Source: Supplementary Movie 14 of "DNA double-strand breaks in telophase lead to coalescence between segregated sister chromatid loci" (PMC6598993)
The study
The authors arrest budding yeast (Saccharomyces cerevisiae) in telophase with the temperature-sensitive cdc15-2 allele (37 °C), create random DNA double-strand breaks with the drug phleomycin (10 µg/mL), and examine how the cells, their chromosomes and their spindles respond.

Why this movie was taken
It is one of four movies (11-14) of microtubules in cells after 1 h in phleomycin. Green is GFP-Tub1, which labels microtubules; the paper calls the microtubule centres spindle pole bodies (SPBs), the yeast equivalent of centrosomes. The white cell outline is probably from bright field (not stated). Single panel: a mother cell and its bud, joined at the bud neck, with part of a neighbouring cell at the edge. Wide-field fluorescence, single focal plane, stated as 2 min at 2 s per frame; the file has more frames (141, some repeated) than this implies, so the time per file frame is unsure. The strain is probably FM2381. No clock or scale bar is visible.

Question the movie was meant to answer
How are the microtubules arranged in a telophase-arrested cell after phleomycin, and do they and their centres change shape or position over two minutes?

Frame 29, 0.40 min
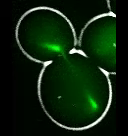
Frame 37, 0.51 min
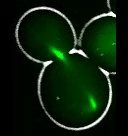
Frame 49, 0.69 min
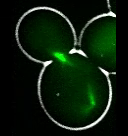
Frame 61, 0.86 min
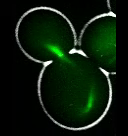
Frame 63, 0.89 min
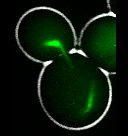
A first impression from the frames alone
The fibre from the bud's pole shortens or fades each time the pole advances to the neck, possibly a repeating cycle. Seen: the fibre is clear at 0.40, reduced to a stub by 0.46-0.51 as the bundle enters the neck, and short while the pole is in the mother (0.51-0.74). It is long and clear again once the pole is back in the bud (0.89-1.89), then fades at 1.94-2.00 as the bundle slides up to the neck again. Inference: the fibre may be an astral microtubule whose shrinkage at a captured tip pulls the pole into the mother, and whose regrowth lets or pushes it back. The movie would then end just before a second crossing. Counter-evidence: at 1.09-1.16 the pole nears the neck while the fibre looks longer. Loss of focus could mimic shortening. Two events do not establish a cycle.

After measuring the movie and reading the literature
Fibre dims, then turns, during one pole crossing
In one damaged yeast cell, the thin microtubule fibre ahead of a spindle pole looked shorter in two of three moves towards the mother, but blurring and turning confuse its length, and one crossing cannot show a repeating shrink-and-regrow cycle.

A yeast cell held at the end of mitosis keeps one spindle pole in the mother and one in the bud. After phleomycin, the bud's pole in this film slips through the neck into the mother and returns. The first reader thought a thin fibre ahead of the pole shortens at each advance and regrows at each retreat, perhaps as a cycle driven by shrinkage at a captured tip. The decisive tests, 3D length and markers for the pole and the fibre's tip, cannot be run on this single-plane, one-label film, so mechanism stays untested.

I merged repeated frames into 59 images about 2 s apart. There is one full crossing: the pole goes from 8 px inside the bud at 22 s to 10 px inside the mother at 45 s, then jumps back 9.5 px between 51 and 53 s. It reaches the neck again as the film ends.

The fibre looks shorter in 2 of 3 advances. At entry it falls from 34 to 16-22 px, and at the end from 39 to 25 px; length and pole position correlate at -0.54. In the advance at 59-69 s it does not shorten (+3 px), and the final dimming starts near 102 s, while the pole is still withdrawn. So 'each time' is wrong, though the association is partly there.

Blur weakens the length reading. Median fibre width rises from 3.1 to 7.9 px in the crossing, and at entry wide-band signal rises while the narrow core falls, although halo from the bundle may contribute. After entry, from about 33 s, the fibre lies at 7-25 degrees instead of about 50, towards the mother's shoulder, and is 22-28 px long. This turn follows entry, so it did not start it, and its correlation with pole position is not significant (0.062). At the end the fibre turns only 9 degrees, and narrow and wide signal fall together, as real shrinkage would give.

Regrowth does not drive the return: the jump takes one interval with about 2 px of length change. A release, or a pull from the bud side, is a guess.

I favour an astral microtubule that leaves focus and changes angle, at about 40%; shrinkage at a captured tip remains possible for the first entry, at 25%. The fibre could even be nuclear. Movie 13's crossing shows a sideways fibre by eye, not measured.

The paper reports the crossing and pull-back but not this fibre. Astral sliding and pivoting during neck transits are known elsewhere. What is new is one description in one cell, of low interest without 3D imaging.

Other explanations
1. Capture-shrinkage pulls the pole in (first reader), about 25% for entry 1. FOR: length 34->16 px over 22-31 s at a steady angle; apparent shortening in 2 of 3 advances; length-pole correlation -0.54. AGAINST: blur at the same time; length 22-28 px while the pole goes deeper; no shortening in advance 2; dimming precedes advance 3.
2. Regrowth pushes the pole back, about 3%. AGAINST: 9.5 px return in about 2 s with 2 px of length change; later growth (29->45 px, 53-87 s) accompanies a pole drifting towards the neck, not away.
3. Repeating cycle, under 10%. 1 full crossing in 2 min; not testable.
4. Focal loss alone, without mechanical meaning, about 20%. FOR: single plane, wide blurred fibre. AGAINST: a ridge is followed at a new angle.
5. Nuclear (detached interpolar) microtubule, about 20%, overlapping the others. FOR: outside the crossing the fibre points within about 13 degrees of the mother's bundle at most time points; Movie 12 shows such fibres. AGAINST: deviates 22-49 degrees during most of 33-51 s and up to 28 degrees at 75-77 s; authors class this cell as without apparent interpolar fibres.
6. Display or compression artefact, under 5%.

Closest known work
Nearest: PMC6080947 (passages opened): in HU-arrested kar9-delta cells, spindle movements through the neck coincide with lateral sliding of an astral microtubule along the cortex; dynein capture-shrinkage at the bud tip is also shown. Same kind of motion; differs in stage, treatment and direction (here a bud pole enters the mother).
PMC3983083 (passages opened): astral microtubules pivot about the pole during movement to and through the neck; normal mitosis.
PMC5584168 (passages opened): kar9-delta spindles oscillate across the neck under dynein pull; different stage and mutant.
PMC6598993 (source, opened): the same crossing, no fibre measurement.
PMC12604858 (title and abstract only): later telophase-repair work.
Left as new: only a description of one fibre during one reverse crossing in a damaged telophase cell.

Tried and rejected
First ray tracer gave unstable lengths in diffuse frames; length, angle and width were remeasured. Ridges at 33, 35, 37 and 61 s were ambiguous or failed and left out of the a check correlations. First width fit failed and was redone. Fixed tip position as a sign of capture: no reliable support. Mother-bundle position as the driver: correlation +0.07 (x), -0.30 (y), no clear link. Pivot as the cause of entry: rejected, because the angle did not change until after entry. Movie 13's fibre was judged by eye only, not measured.

